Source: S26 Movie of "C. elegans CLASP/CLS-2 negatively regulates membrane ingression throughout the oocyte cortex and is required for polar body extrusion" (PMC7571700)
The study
The authors use live imaging of C. elegans oocytes to ask how the meiotic spindle and the oocyte cortex relate to polar body extrusion in meiosis I. They compare control oocytes with oocytes lacking CLS-2 (a CLASP family microtubule regulator), KLP-18 (kinesin-12) or MEI-1 (katanin).

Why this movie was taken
It is part of a set following contractile proteins over the whole oocyte cortex, in control and mutant oocytes. Three example oocytes, side by side, all from homozygous cls-2(or1948) mothers (a putative null allele), were dissected out of the worm (ex utero). Green is mNeonGreen::ANI-1 (anillin, a scaffold protein of the actomyosin cortex and contractile ring); magenta is mCherry::H2B (histone, chromosomes). Spinning disk confocal z-stacks with 1 µm spacing were taken every 10 s; these frames are probably maximum projections. The 37 frames would then cover about 6 min of meiosis I. No clock or scale bar is visible in the frames supplied. Signal outside the oocytes can come from neighbouring gonad or embryos.

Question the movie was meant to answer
How is anillin distributed over the oocyte cortex and near the chromosomes, and how does this change with time in cls-2 mutants?

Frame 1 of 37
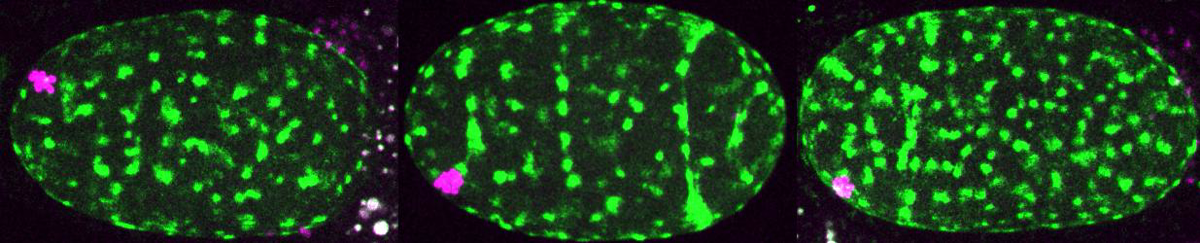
Each of these three oocytes is one large cell running meiosis I, which must discard half its chromosomes into a tiny polar body. Normally, an acentrosomal spindle sits against the cortex at the future anterior end. At anaphase, RhoA activates actin and myosin across the whole cortex, producing shallow transient furrows, while a contractile ring assembles over the spindle and closes into a tube around the outer chromosome set. Anillin binds RhoA, actin, myosin and septins, so ANI-1 reports where this machinery gathers. CLS-2 stabilizes microtubules and supports spindle assembly and chromosome segregation; the movie asks how the cortex behaves without it.

The cortex is already organized for contraction: ANI-1 is concentrated in discrete patches over the entire surface rather than only near the chromosomes. Some patches line up in bands across the long axis, most strikingly in the middle oocyte, where ANI-1 thickens where the bands reach the cell edge. The edge shows no notch there, so these are contractile bands whose furrows, if any, are still too shallow to see. H2B marks a single chromosome cluster close to the cortex near one end of each oocyte. The lobed cluster in the close-up shows no separated sets, consistent with a stage before or early in anaphase, and nearby ANI-1 patches form no recognizable ring around it.

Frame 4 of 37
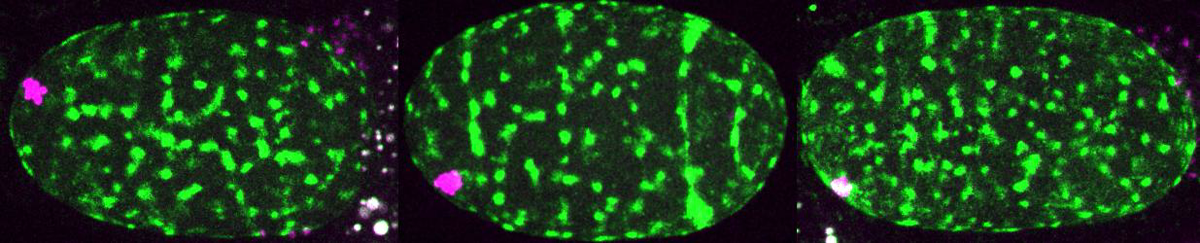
The cortex is remodelling its contractile patches within tens of seconds while larger bands outlast them. In the first oocyte, faint ANI-1 haze condenses into compact patches that line up in a short chain, while a nearby patch shrinks to a dot. Neighbouring patches hold their place, so much of this looks like local assembly and disassembly, probably following RhoA activity, as in the C. elegans zygote, where active RhoA pulses together with myosin (PMC5354522).

The middle oocyte keeps its thick bands, and the one nearest the chromosomes gains patches toward the cell edge, fitting sites where contractility is renewed, though the cell edge is still not indented. In the third oocyte, the band near the chromosomes breaks into scattered patches, so these assemblies can also dissolve.

The first oocyte's chromosomes shift slightly toward the cell end, past nearly stationary patches. The third oocyte is already gathering ANI-1 at its chromosomes: the overlap rises from about a third of the cluster to most of it in 30 s, while ANI-1 also thickens along the cell edge there, making local recruitment likelier than chance overlap in projection. No cluster visibly separates, and no clear ring has formed.

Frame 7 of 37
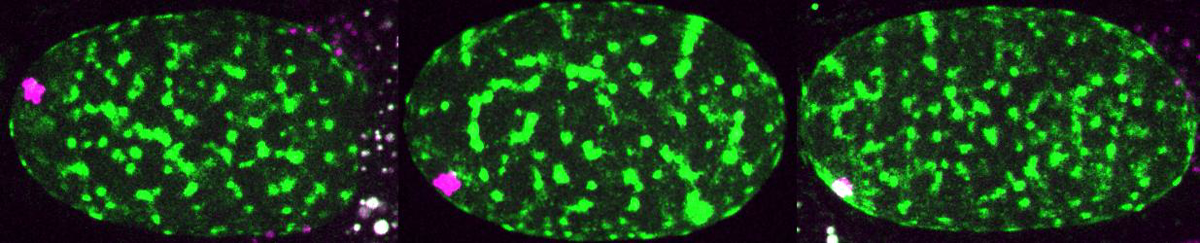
The middle oocyte is rearranging its contractile bands as ANI-1 spreads over more of its cortex. Over about 30 s, the band farther from the chromosomes loses its thin central stretch but keeps its thick ends at the cell edges. The band nearer the chromosomes breaks, and its remaining segment joins a bent chain of patches. The bands can therefore lapse quickly, probably as local RhoA activity falls, while other sites switch on.

Between the bands, diffuse ANI-1 and separate patches consolidate into a thick bar within about 20 s while nearby patches fade. Local recruitment probably combines with short-range pulling by actomyosin; ANI-1 alone cannot separate them.

The chromosomes remain single clusters. In the third oocyte ANI-1 builds a thick strip along the cell edge at the chromosomes and covers most of the cluster, so its scaffold there is growing. ANI-1 also touches the edge of the middle cluster, but no clear ring forms. In the first oocyte, the cortex around the chromosomes stays poor in large patches.

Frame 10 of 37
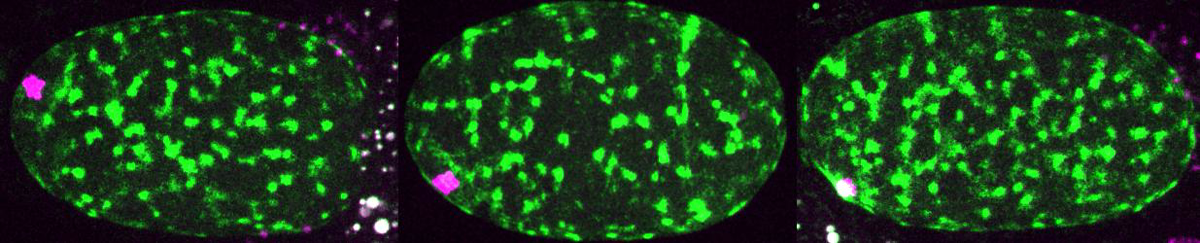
The middle oocyte re-forms a contractile band where one had just come apart. Between its thick ends, ANI-1 returns within about 20 s as a thin, straight line that takes in a neighbouring patch, then partly fades; the larger end accumulation shrinks meanwhile. The band's centre lapsed only briefly, so the site probably kept residual actomyosin or active RhoA that favoured reassembly.

Other assemblies have shorter lives. The bent chain nearer the chromosomes briefly lines up with the new bar into a longer arc, then both thin and break up, and ANI-1 cover across this oocyte's cortex starts to fall. Nearby, ANI-1 haze condenses into two compact patches while an adjacent patch shrinks to a dot and is gone within 30 s. That order, diffuse then compact then gone, fits pulses of RhoA-driven recruitment, contraction and disassembly.

In the first oocyte, patches now form closer to the chromosomes. ANI-1 still overlaps the third oocyte's chromosomes and lines the cell edge on either side of them, but no oocyte shows a clear ring or separated chromosome sets.

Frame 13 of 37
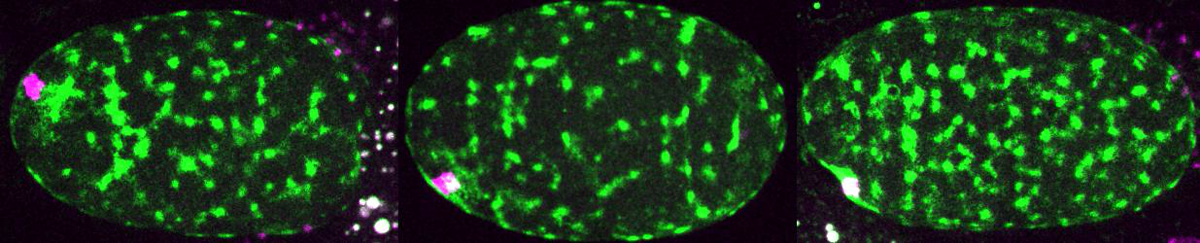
The cortex is now concentrating contractile scaffold beside the chromosomes in all three oocytes, which could be an early step toward a polar body ring. In the first oocyte, the previously sparse cortex builds a broad ANI-1 mass on the inward side of the chromosomes over about 30 s. In the middle oocyte, ANI-1 overlap grows from almost none to about half of the cluster. In the third, which started earlier, the strip along the cell edge thickens into a wedge on both sides of the chromosomes. Still, none shows a clear ring or separated chromosome sets.

The first oocyte also assembles a transverse band: nearly stationary patches enlarge and ANI-1 fills the gaps between them, while several patches on its chromosome side shrink. Local RhoA-driven recruitment probably dominates, with some pulling together by actomyosin. The third oocyte briefly reassembles a band near its chromosomes. The middle oocyte instead loses about a third of its patch cover, and its thin band breaks up again, just as ANI-1 rises at its chromosomes. The two pools can therefore change in opposite directions, which points to separate local control.

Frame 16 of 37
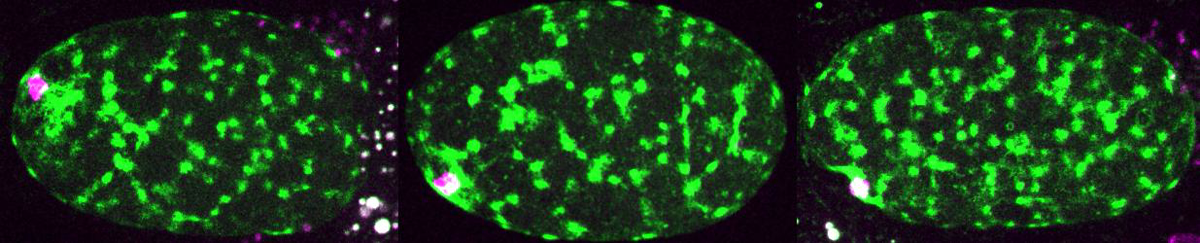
All three oocytes keep building contractile scaffold around their chromosomes, which strengthens the case for early ring assembly. The middle oocyte changes most: ANI-1 grows into a dense mass along the inward side of its cluster and covers more of it. In the first oocyte the ANI-1 mass holds and now touches the cluster. In the third, ANI-1 lies along the cell edge on both sides of chromosomes that have moved about a micron inward, perhaps with cortex folding there. None shows a clear ring or separated chromosome sets.

Elsewhere, pulses continue. The middle oocyte regains about half again its patch cover after the recent dip: in its centre, faint ANI-1 haze becomes a compact patch within about 20 s while an oblique bar breaks into separate patches, probably reflecting RhoA activity rising and falling locally. The thin band there breaks and partly re-forms at the same site, again suggesting that the site favours reassembly, whereas the first and third oocytes' bands fragment.

The third oocyte also shows several hollow ANI-1 rings, a little over a micron wide, in its central cortex. They could be scaffold around cortical granules fusing with the surface, which in C. elegans happens during anaphase I (PMC10760073), but no granule marker is present.

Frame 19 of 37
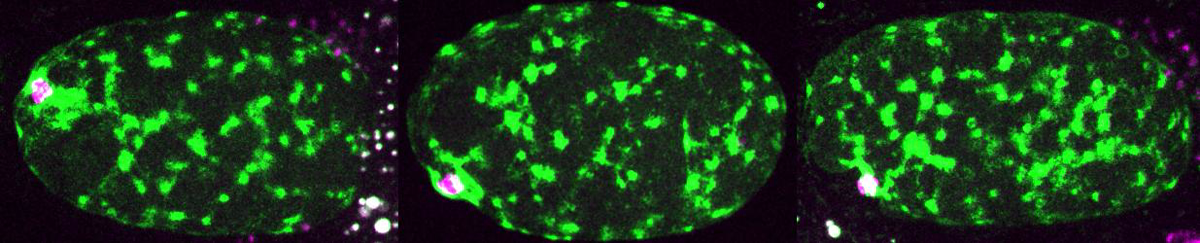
The cortex beside the chromosomes is deforming as well as gathering scaffold. In the third oocyte the cell edge folds in more deeply at the cluster, a rounded lobe of cytoplasm bulges beside it, and the chromosomes move about another micron inward. Cortical tension is probably pulling this region in, supporting the folding I suspected earlier. In the middle oocyte ANI-1 now forms an irregular rim around an ANI-1-poor patch over the cluster, while nearby patches clear from that end of the cell; in the first, the mass becomes denser and ANI-1 outlines much of the cluster. Either rim could be a forming ring seen in projection, but no constriction or separated chromosome sets are visible.

In the third oocyte, separate patches farther along also grow and join into a long oblique chain. Among the patches, micron-scale ANI-1 rings keep appearing; several become filled patches within about 10 s, and one then fades. This closing fits scaffold shutting around fused cortical granules, though other small contractile rings could look the same.

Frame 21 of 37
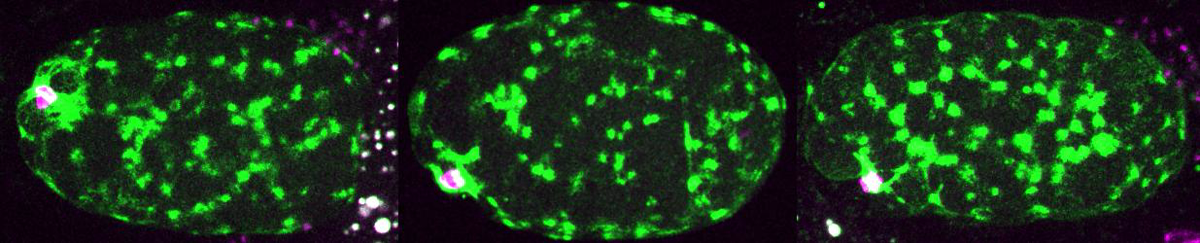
The first oocyte's cortex is now buckling around its chromosomes, as the third's already was. Faint ANI-1 strands thicken over about 20 s into arches that run from the dense mass around a rounded, ANI-1-poor area roughly 3-4 µm across. Fainter strands outline another bulge on the chromosomes' other side, and the cluster shifts slightly inward. Contractile cortex is probably pulling in at the chromosomes while less contractile membrane bulges beside them. The loop lies beside the cluster rather than around it, so I would not call it an extrusion ring. The third oocyte's lobe persists with ANI-1 along its border; the middle oocyte keeps its irregular ANI-1 rim around the cluster. No chromosome sets visibly separate.

Elsewhere, patches still turn over. In the first oocyte, a transverse bar near the mass almost vanishes within 20 s while its neighbours stay put, favouring local disassembly over being pulled into the mass. The third oocyte's oblique chain breaks into compact patches, so it was short-lived too.

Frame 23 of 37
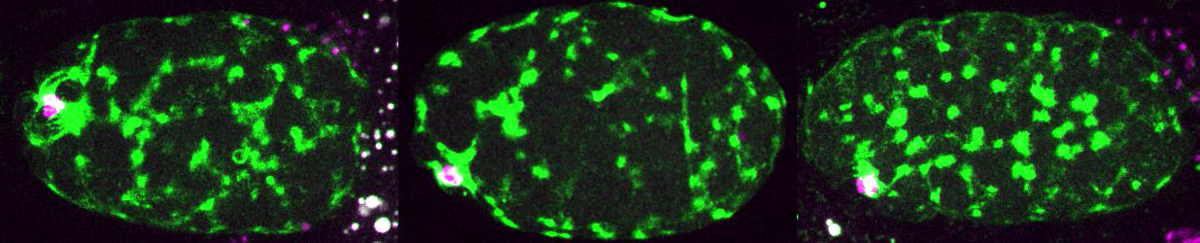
The first oocyte is pulling its chromosome end into tighter folds. Over 20 s the ANI-1-poor loop narrows slightly while the strands arching over it thicken. On the chromosomes' other side, ANI-1 draws a stronger rim around the second bulge, with rib-like strands running into the dense mass. The cluster moves another 1-2 µm inward, so contracting cortex is probably drawing the region in and gathering it into pleats. ANI-1 leaves one lobe of the cluster uncovered on the bulge side, toward the cell end; the lobes stay in contact, and no clear extrusion ring is visible.

The middle oocyte is folding in too. Its scaffold becomes a dense mass with two arms reaching inward, the chromosomes have moved about a micron in from the cell edge, and a small ANI-1-poor blister swells beside them. The third oocyte's lobe loses definition as its notch becomes shallower, so that deformation may be partly reversible.

Farther away, the first oocyte joins patches into an angled band, whereas many of the middle oocyte's central patches fade as its transverse band sharpens. A micron-scale ANI-1 ring appears in the first oocyte, resembling the possible exocytosis sites noted in the third.

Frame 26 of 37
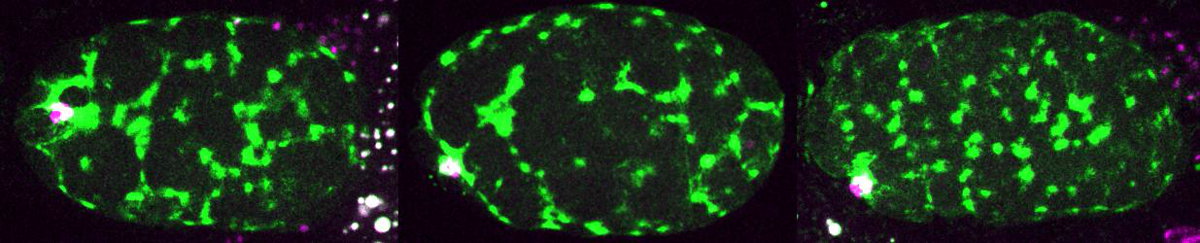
The middle oocyte is now the best candidate for ring closure. Over 30 s the ANI-1-poor centre of its chromosome cluster shrinks from a sizeable gap to a speck as the surrounding ANI-1 rim closes in. A contractile ring narrowing over the chromosomes would look like this, but so would scaffold simply piling up over them, and with no membrane marker or separated sets I can't call it extrusion. The whole assembly also moves about a micron farther in, leaving ANI-1 specks behind at the old cell edge, while the pale blister beside it grows. The scaffold is thus being drawn into the cell rather than pinching a chromosome-bearing bud outward.

In the first oocyte, the bulge at the cell end balloons out within 10 s and then draws back, while the strands over the loop merge into a thick band and the chromosomes move about a micron inward. Tension on the pleats probably pushes cytoplasm into weaker cortex. The third oocyte's lobe regains a smooth ANI-1 outline, and one H2B lobe stays free of ANI-1 on the outward side of its mass.

Farther away, the first oocyte links patches into longer transverse bands, the middle oocyte's sharp band largely collapses in about 10 s, and many of the third's patches shrink. Global contractility is therefore not synchronized between the oocytes.

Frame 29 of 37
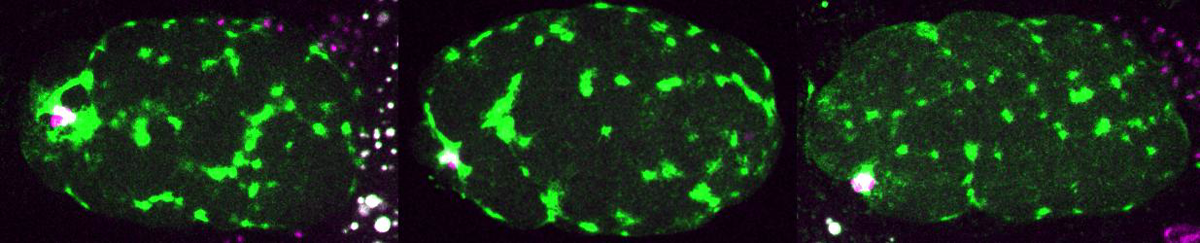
The third oocyte is clearing contractile scaffold from much of its central cortex. Over 30 s its patch cover halves, most patches shrinking or vanishing with little movement, and a cluster of large patches is reduced to two small dots. Local disassembly, probably as RhoA activity falls, fits this better than flow toward the chromosomes. Bleaching alone would not explain it, because a few large patches persist and new ones form toward the far end. Contractility continues too: ANI-1 gathers at an indentation of the cell edge while the far end bulges.

Beside its chromosomes, the broad ANI-1 cap draws into a compact mass over the cluster. In the middle oocyte, the possible ring has filled in and shows no opening. Its star-shaped scaffold and chromosomes have now retreated about 3 µm from their starting place, lying at the base of a pale cytoplasmic blister that receives no chromosomes. The cell's outline grows lobed around them, fitting the abnormally deep ingressions known in cls-2 mutants (PMC10569601). The first oocyte keeps its ANI-1-poor loop. Its nearby transverse band shrinks to a compact patch, while patches farther away join into an oblique band. No separated chromosome sets or completed polar body can be identified.

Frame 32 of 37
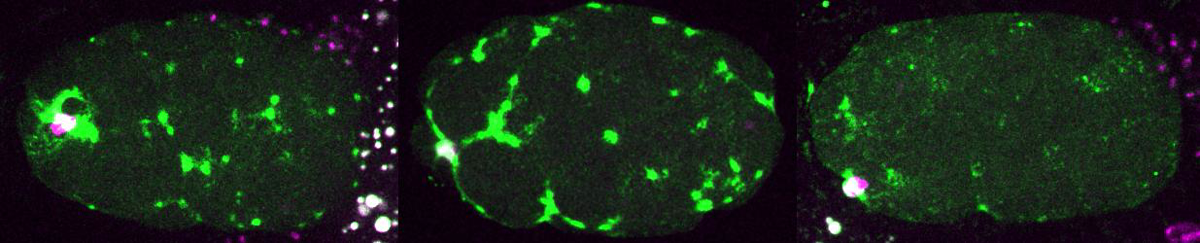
The third oocyte has almost shut off global contractility, and its shape relaxes as it does. Over 30 s nearly all cortical ANI-1 patches shrink to specks or haze, the deep side indentation flattens and the outline becomes a smooth oval. The furrows therefore probably need ongoing actomyosin tension, now lost as RhoA activity falls. ANI-1 persists at the chromosomes, suggesting separate local control, but its relation to them reverses: the uncovered part of the cluster had faced outward and now protrudes inward, while the ANI-1 mass lies on the cortical side. Chromosomes that the scaffold had drawn itself around are probably slipping back toward the cytoplasm, although lobes still touching cannot exclude late segregation.

The first oocyte seems to be following: its oblique band briefly extends into an arc, then fragments, and most patches shrink. One haze still condenses into a patch and draws closer to its neighbour. The mass and loop by the chromosomes remain.

The middle oocyte stays contractile, though its patches thin. A faint ANI-1 thread joins its large oblique bar to the scaffold at the chromosomes and thickens into a continuous strand within about 20 s, probably a furrow between bulging cortical lobes. The cell edge is notched there, with the chromosome cluster at the bottom. The cluster's projected area has fallen to not much more than half of what it was, so it is being squeezed, is turning edge-on or is leaving the imaged depth.

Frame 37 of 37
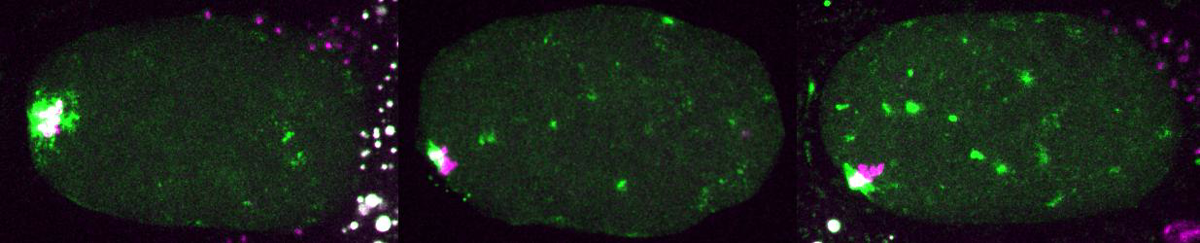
The middle oocyte now shuts down its global contractility. Over about 50 s its large bar breaks into pieces that shrink nearly in place, the strand to the chromosomes reopens, the blister beside them flattens and the lobed outline becomes nearly smooth. The chromosomes, first pulled slightly farther in, move back about 1.5 µm toward the cell edge. This again fits local disassembly as RhoA activity falls, with furrows relaxing once tension is lost. The first oocyte loses almost all its patches too. Its ANI-1-poor loop collapses into a dense mass around the chromosomes, which move back toward the rounding cell end, so those pleats were reversible. In the third oocyte a few new compact patches form within about 30 s, but no deep furrow returns.

ANI-1 outlasts the global patches at all three clusters, supporting separate local control, although in the middle oocyte it dwindles to a small cap. In the middle and third oocytes, that ANI-1 stays on the cortical side while more H2B emerges from it into the cytoplasm, still connected. All three clusters also spread out as they relax, the H2B area growing by about a third to two thirds. The chromosomes are probably being left inside the oocyte as a failing ring falls apart, as expected for cls-2 mutants, whose chromosomes fail to separate or be extruded (PMC10569601); late inward segregation of one set remains possible. The movie ends without an identifiable polar body.

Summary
In meiosis I, an oocyte contracts its whole cortex while a local ring normally pinches off a polar body. ANI-1 reports where the contractile scaffold gathers. From 0 to about 2 min, all three cls-2 oocytes carried patches over the entire surface. Patches condensed, joined into often transverse bands and dispersed within tens of seconds, mostly in place, probably following local RhoA activity. ANI-1 gathered near the chromosomes within the first minute in the third oocyte and by 2 min in all. From about 3 min it was dense there, and the cortex folded and bulged beside the chromosomes. All three clusters were drawn inward by roughly 3-5 µm (taking an oocyte as about 50 µm long), probably by actomyosin tension; in the middle oocyte a pale blister without chromosomes swelled beside the notch. Global patches declined from about 3.5 min in the third oocyte, 4.5 min in the first and mostly after 5 min in the middle. They were nearly gone by about 5, 5.5 and 5.7 min, with a slight return in the third. Outlines smoothed, so the deformations were largely reversible. ANI-1 remained at the chromosomes, on their cortical side in the middle and third oocytes, where H2B emerged inward. No polar body was identifiable.

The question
The movie answers much of it. ANI-1 begins as patches and bands across the entire cortex (frames 1-10), builds up beside and over the chromosomes (13-26), and ends near them after most other patches have gone (37). The accumulation is irregular, with arms or loops. The middle oocyte comes closest to a ring: an irregular rim (18-24) whose ANI-1-poor centre narrows and fills (23-27). It does not become a tube, and the assembly is pulled into the cell instead. In another cls-2 oocyte filmed by the authors, an ANI-1 arch likewise collapses to a few bright foci, and unstable or absent myosin rings are reported for cls-2 mutants (PMC10569601). The authors' control oocytes also lose most cortical ANI-1 patches by about 5 min, so neither the patches nor their shutdown requires CLS-2. The disordered ring and deep folding at the chromosomes are better candidates for effects of losing it. Projection hides depth, membrane is unmarked and there are only three examples. Extrusion after the last frame cannot be excluded.

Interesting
1. Global and chromosome-associated ANI-1 come apart: in the middle oocyte distant patches dip while ANI-1 rises at the chromosomes (frames 10-13), and in all three the distant patches disappear first (32-37). Chromosomes or spindle may sustain local RhoA activity. I am confident of the pattern, less so of the cause. Image a RhoA sensor with ANI-1 and move the spindle away from the cortex, for example by depleting kinesin-1.

2. Micron-scale ANI-1 rings appear away from the chromosomes (third oocyte, frames 11-19; first, 21-23), and some fill within about 10 s. They may be scaffold closing around cortical granules being exocytosed, which occurs in anaphase I (PMC10760073). Confidence is low to moderate. Add a granule-cargo marker, image faster, and block exocytosis with separase depletion.

3. Chromosomes and scaffold change places. In the third oocyte uncovered H2B faces outward (frames 22-28), then inward (31-37), leaving ANI-1 on the cortical side; the middle oocyte also ends this way. Chromosomes probably slip back from a failing ring, though one set could be segregating inward. The reversal is clear, its meaning less so. Follow later with membrane and tubulin markers in single z-planes, and count the chromosomes retained.

